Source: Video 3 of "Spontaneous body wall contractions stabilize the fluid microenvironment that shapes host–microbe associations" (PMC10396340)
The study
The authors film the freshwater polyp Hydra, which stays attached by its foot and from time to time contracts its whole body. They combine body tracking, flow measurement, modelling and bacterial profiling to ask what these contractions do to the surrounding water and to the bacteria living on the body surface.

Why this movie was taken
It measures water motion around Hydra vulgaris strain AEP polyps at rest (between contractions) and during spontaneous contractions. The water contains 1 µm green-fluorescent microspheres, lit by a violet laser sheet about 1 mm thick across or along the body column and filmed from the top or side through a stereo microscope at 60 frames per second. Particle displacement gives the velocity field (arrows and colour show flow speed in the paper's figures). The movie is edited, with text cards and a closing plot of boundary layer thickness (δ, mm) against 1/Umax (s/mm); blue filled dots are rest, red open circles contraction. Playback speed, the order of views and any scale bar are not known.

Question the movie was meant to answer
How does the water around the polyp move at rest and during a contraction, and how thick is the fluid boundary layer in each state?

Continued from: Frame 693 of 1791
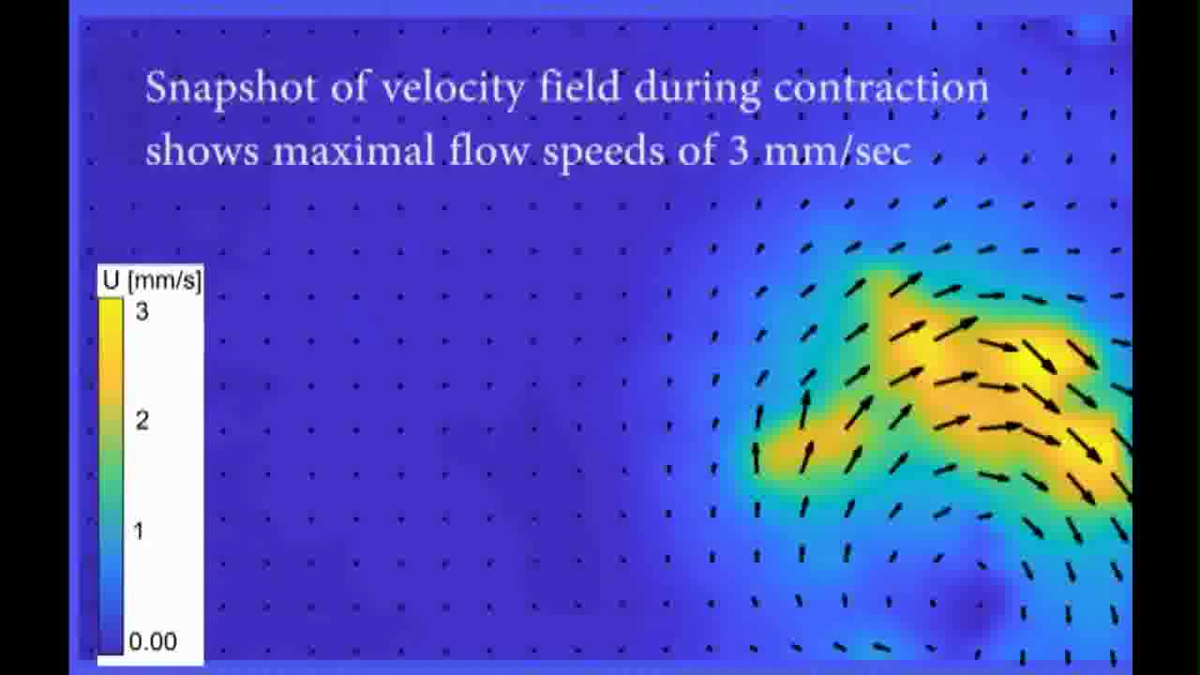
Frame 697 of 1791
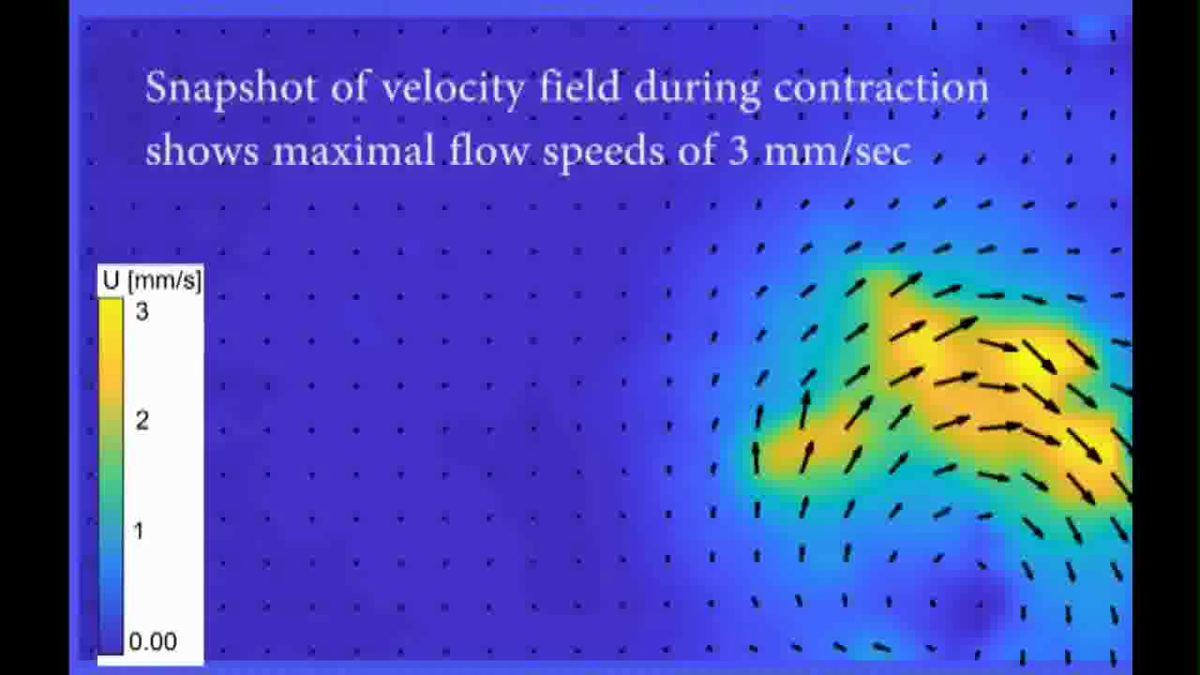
The polyp and its water do not advance here: the same single-moment velocity map is held, so these frames cannot show how long the fast flow lasts or how quickly viscosity damps it.

The held map does show that the contracting polyp stirs water unevenly. A smaller fast patch, at roughly 2 mm/s, is separated by slower flow from the main band, which reaches the stated maximum of 3 mm/s. If the map comes from the crown's first entry into the sheet, as its pattern suggests, the main band covers the hub and the leading tentacles, and the smaller patch lies among the tentacles on the trailing side. Two tentacle groups being pulled by the sinking head could therefore produce this pattern, but the animal's outline is not drawn, so that is still an inference. The main band also runs out of the mapped area, so the turning flow is only partly captured. Without the position of the outer epithelium, the distance from the body wall, and therefore the boundary layer thickness, cannot be read.

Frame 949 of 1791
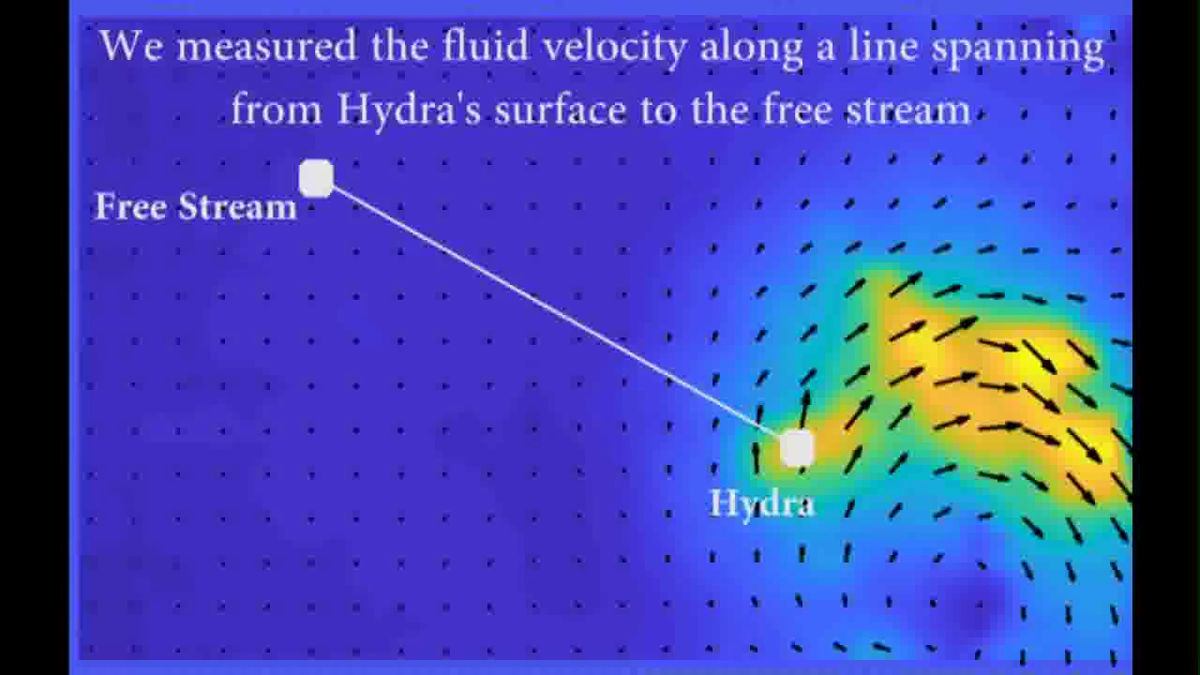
The contracting polyp drags its neighbouring water along, and the motion fades outward into slowly creeping water. The map is the same held moment, but it now marks a point on Hydra's surface, within the smaller fast patch. Speed falls from about 2 mm/s there to a small fraction of that roughly a third of the way along the line to the free stream. Vectors near the marker run mostly across that line, so neighbouring layers of water slide past each other, as expected when viscosity passes on the motion of a moving surface.

This is the moving-surface case I raised earlier: relative to the animal, speed rises outward, so the 90% point lies where the dragged motion has mostly died away. If the map shows the crown's first entry, the marker sits among the tentacles beside the hub, so the line probably starts at the crown and not at the wall of the body column.

Momentum spreads through water hundreds of times faster than small solutes, so one contraction can move water and dissolved products that diffusion would shift only slowly. Without a length scale, thickness still cannot be read.

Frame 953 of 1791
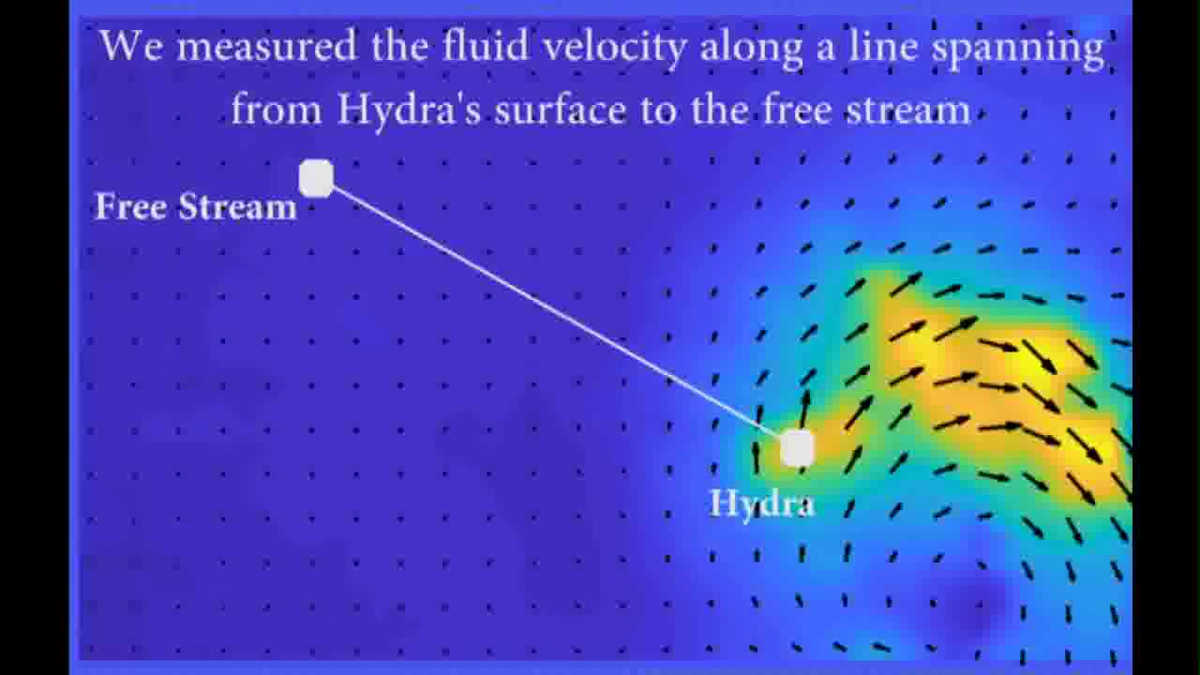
The polyp and its water do not advance here: the same instant of contraction is held, with every vector and the speed pattern around the marked Hydra surface unchanged. The interval therefore says nothing about how long the surface keeps moving or how quickly viscosity damps the flow.

The held map does limit what this one line can tell us. It leaves Hydra on the side where dragged water fades into nearly still water, whereas on the opposite side the marked patch leads toward the faster turning band. A profile taken that way would not fall steadily to rest, so the boundary layer during contraction is probably uneven around the animal. Bacteria on different parts of the glycocalyx could then experience different shear and exchange at the same moment, though the map's grid is far too coarse to resolve flow at the glycocalyx itself.

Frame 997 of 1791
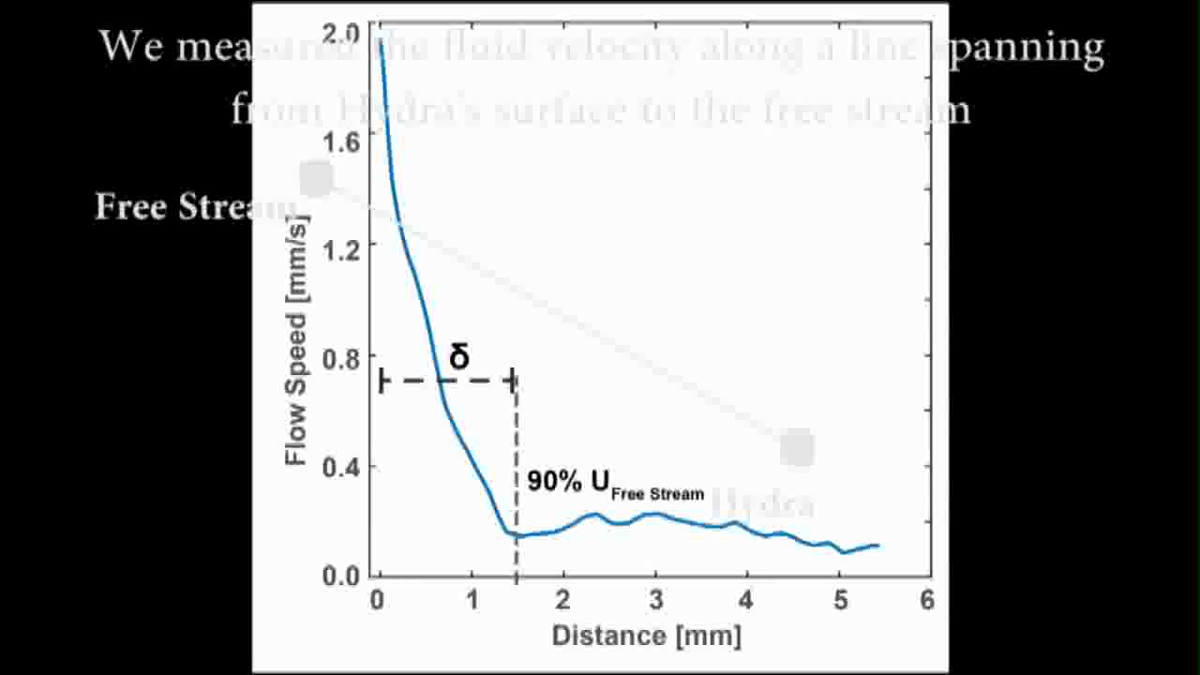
The contracting polyp drags along a layer of water about 1.5 mm thick on this side, much wider than a tentacle. The plotted speed falls from nearly 2 mm/s at the marked Hydra surface to about 0.15 mm/s at the edge of δ, then wanders between about 0.1 and 0.2 mm/s: distant water still creeps, perhaps as background circulation or weak return flow. δ is marked where the curve levels off; my surface-relative reading would put the 90% point slightly closer to the animal.

In water, viscosity spreads motion over 1.5 mm in roughly a second or two, compatible with a brief muscle-driven pull. Oxygen would need roughly ten minutes or more to diffuse that far, so moving this water could probably refresh what the surface bacteria experience.

The steepest fall lies closest to the surface, where tracked tissue may contribute. As the line probably starts among the tentacles, this one profile describes water beside the crown and need not hold along the body column. With no resting profile yet, it does not show whether contraction thins the layer.

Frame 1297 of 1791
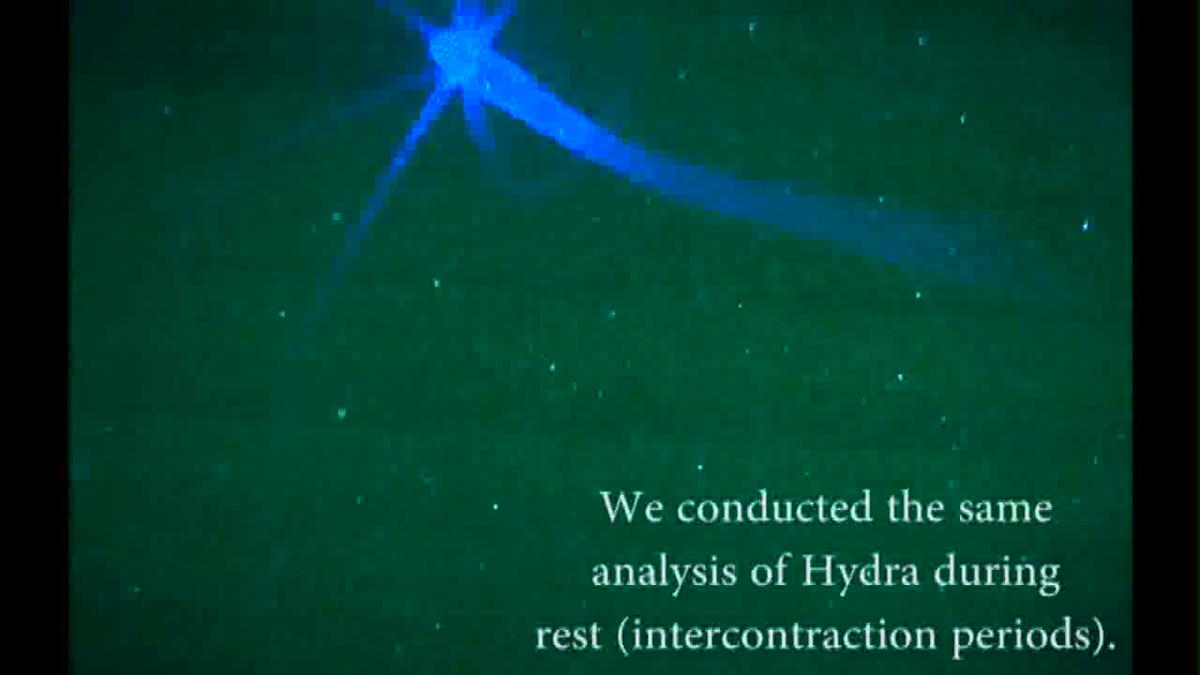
The polyp is now shown at rest, between contractions, with its body extended. Tentacles radiate from a brightly lit head, and the long, slender process beside it is probably the body column, dimming toward the foot as it leaves the sheet. Relaxed lengthwise fibres in the outer epithelium, with circular fibres of the inner epithelium squeezing the fluid-filled gut, would probably hold this shape. Extension spreads the glycocalyx and its bacteria over a longer column, exposed to water the contraction is not stirring.

Hydra's outer epithelium is not known to drive water with beating cilia; flagella line the gut instead. Resting flow outside should therefore come mainly from background circulation or body movements. Rest need not mean a motionless surface: the study's opening movie shows polyps slowly revolving about their foothold between contractions. The resting profile could thus rise away from a still surface, or fall away from a moving one like the contraction profile, which was only held and captioned as a clearly demarcated layer before this view.

One resting image cannot show how far the microspheres travel, so neither resting flow speed nor δ can be read yet.

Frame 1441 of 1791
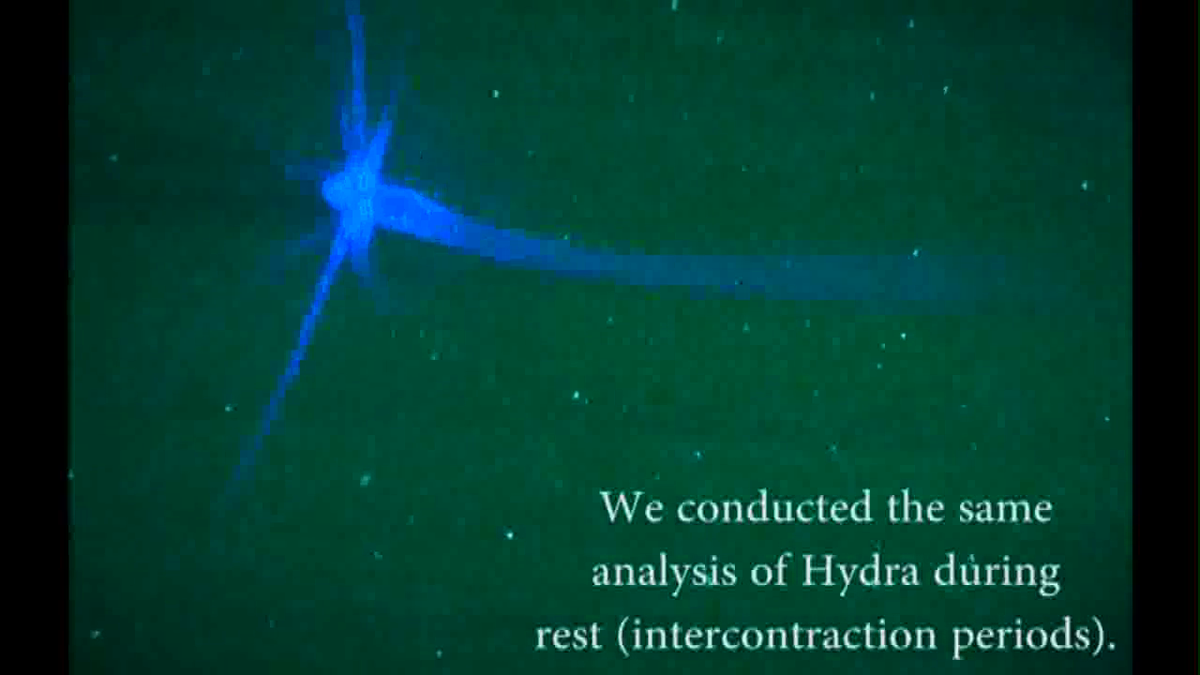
The resting polyp swings about its foot-ward end rather than contracts: its head and crown sweep steadily sideways while the dim foot-ward end moves much less, so the column turns and becomes less bowed without shortening. In the study's opening movie, polyps at rest slowly revolve about their foothold, and this is probably that behaviour, perhaps through uneven tone in the outer epithelium's lengthwise fibres. The tentacles stay spread, unlike in the earlier contraction sequences.

The water turns in a broad loop in the same sense as the head: microspheres ahead of the crown move away, those behind follow, and those near the foot-ward end go the opposite way. The head moves roughly twice as fast as most microspheres around the crown, so this water is unlikely to be carrying it along, while one beside the column near the head keeps closer pace, as if stuck or held in slow, surface-attached water. The sway may therefore help drive the circulation near the crown. The opposite flow near the foot-ward end is not the column's own movement and is probably return or background flow.

Since this resting surface moves, water near it should be partly dragged along. With playback speed unknown, neither resting speed nor δ can be read.

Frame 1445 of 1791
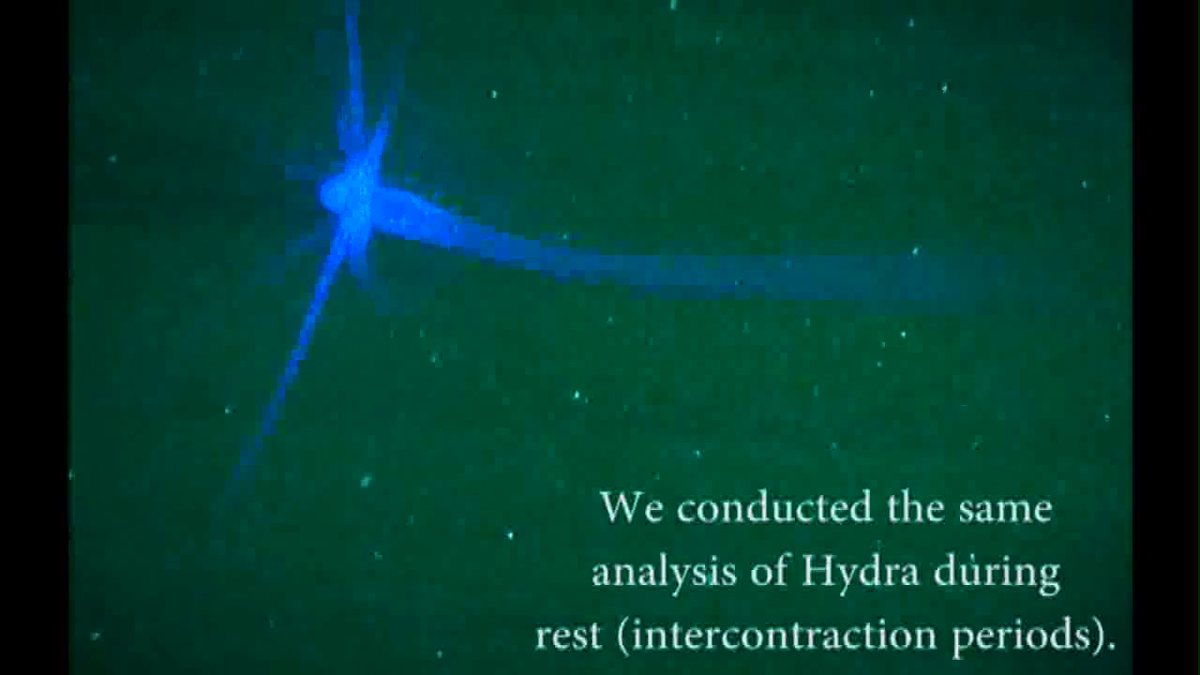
The resting polyp continues its slow sway without contracting. Its head and crown advance by a small fraction of the head's width, partly sideways along the sweep and partly away from the foot-ward end, while the dim end of the column holds its place and the tentacles stay spread. This small gain in reach could come from slow elongation or from the column tilting into the depth of the sheet, since the slight bow left in it is too small for straightening to add much. Either way, the outer epithelium's lengthwise fibres are not pulling together as they do in a contraction burst.

The nearby water barely moves. One microsphere off the head-ward flank of the column shifts the same way as the head and by a similar amount, while another beyond the long tentacle edges the opposite way along the turning loop, and many farther toward the foot stay put. That supports the loop described earlier, but with shifts this small it cannot separate stirring by the animal from background flow, nor give a resting δ.

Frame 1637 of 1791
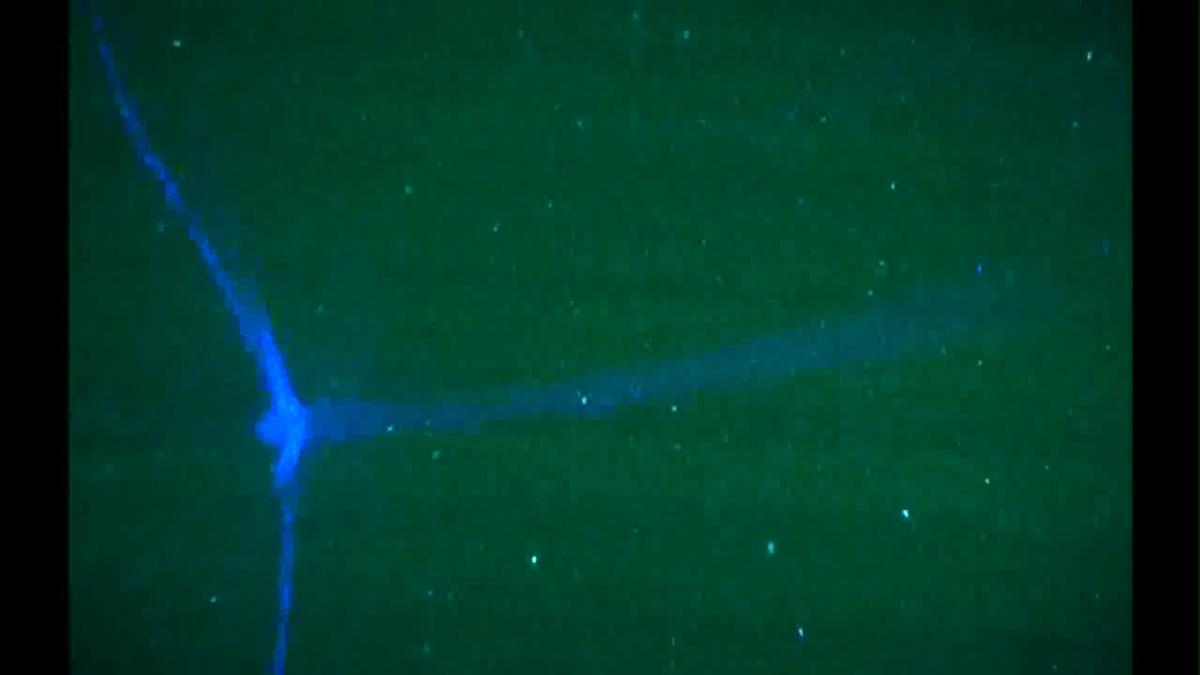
The resting polyp keeps swinging without a contraction: its head sweeps past the dim foot-ward end at a nearly steady pace, and the lit tentacles turn with it as one unit. The foot-ward column changes angle in the same sense, so the turn probably originates near the foot, as expected for an animal revolving about its foothold, perhaps through uneven tone in the outer epithelium. The column stays bowed in the direction of travel while its reach grows by roughly a tenth, which fits slow elongation or a changing tilt. Tilt is certainly plausible, because the column near the head dims and several tentacles leave the sheet.

Microspheres near the crown travel about two thirds of the head's distance, whereas one farther foot-ward and well ahead of the column covers about a tenth. Motion is thus shared most with water near the crown, which favours the animal driving the loop there. Near the foot-ward end, microspheres move at about a quarter to a third of the head's pace in the opposite direction, streaming past a column that turns with the head. That part cannot be drag by the column; it is probably return flow or background circulation. Resting δ still cannot be read.

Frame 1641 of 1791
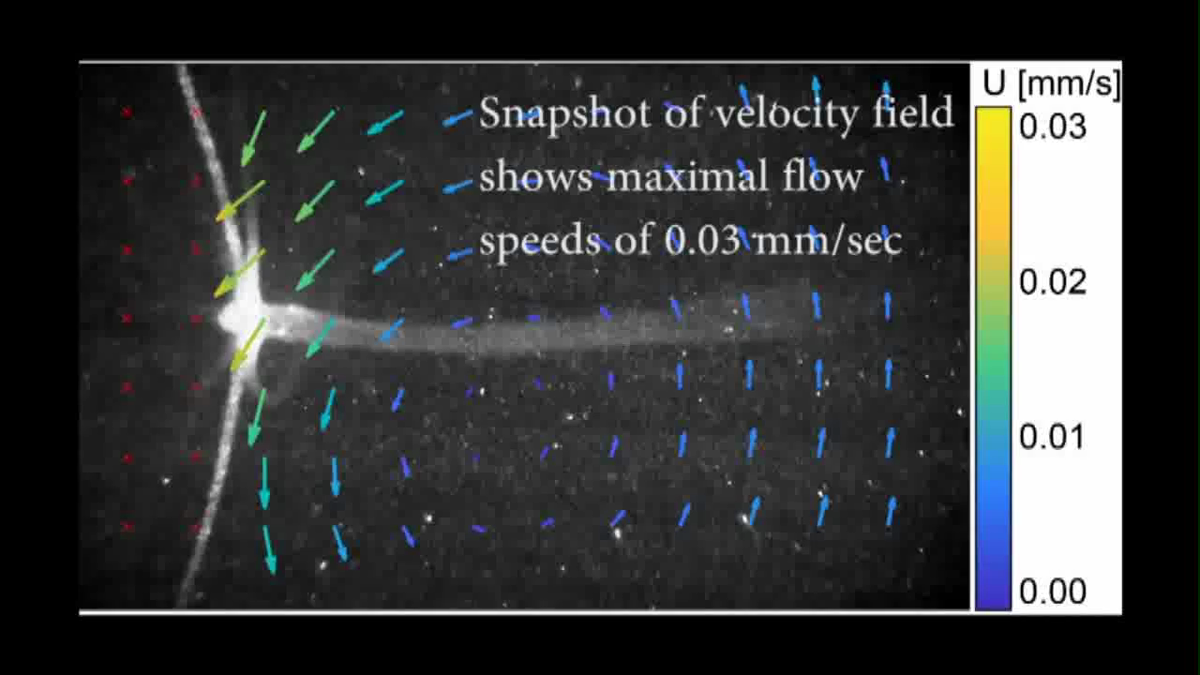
The resting polyp moves its surrounding water at no more than 0.03 mm/s in this snapshot, about a hundredth of the 3 mm/s peak in the contraction map. It shows a posture the animal passed through earlier in the sway, so the changed position is not a sudden movement.

Vectors are longest at the head and tentacle bases, fall to almost nothing around mid-column, then reverse at roughly 0.005–0.01 mm/s toward the foot. The loop thus centres near mid-column, as the microsphere paths showed. Its peak at the crown fits slow swaying as the driver, although some vectors probably track tissue, background flow remains possible, and water beyond the head has no valid vectors.

At this speed viscosity dominates, so water near the body probably follows its motion almost without inertia. Even so, rest is not purely diffusive: 0.03 mm/s would cover 1.5 mm in about 50 seconds, faster than oxygen diffuses. Right beside the glycocalyx, where water moves with the surface, diffusion should still dominate. Resting δ is not yet shown.

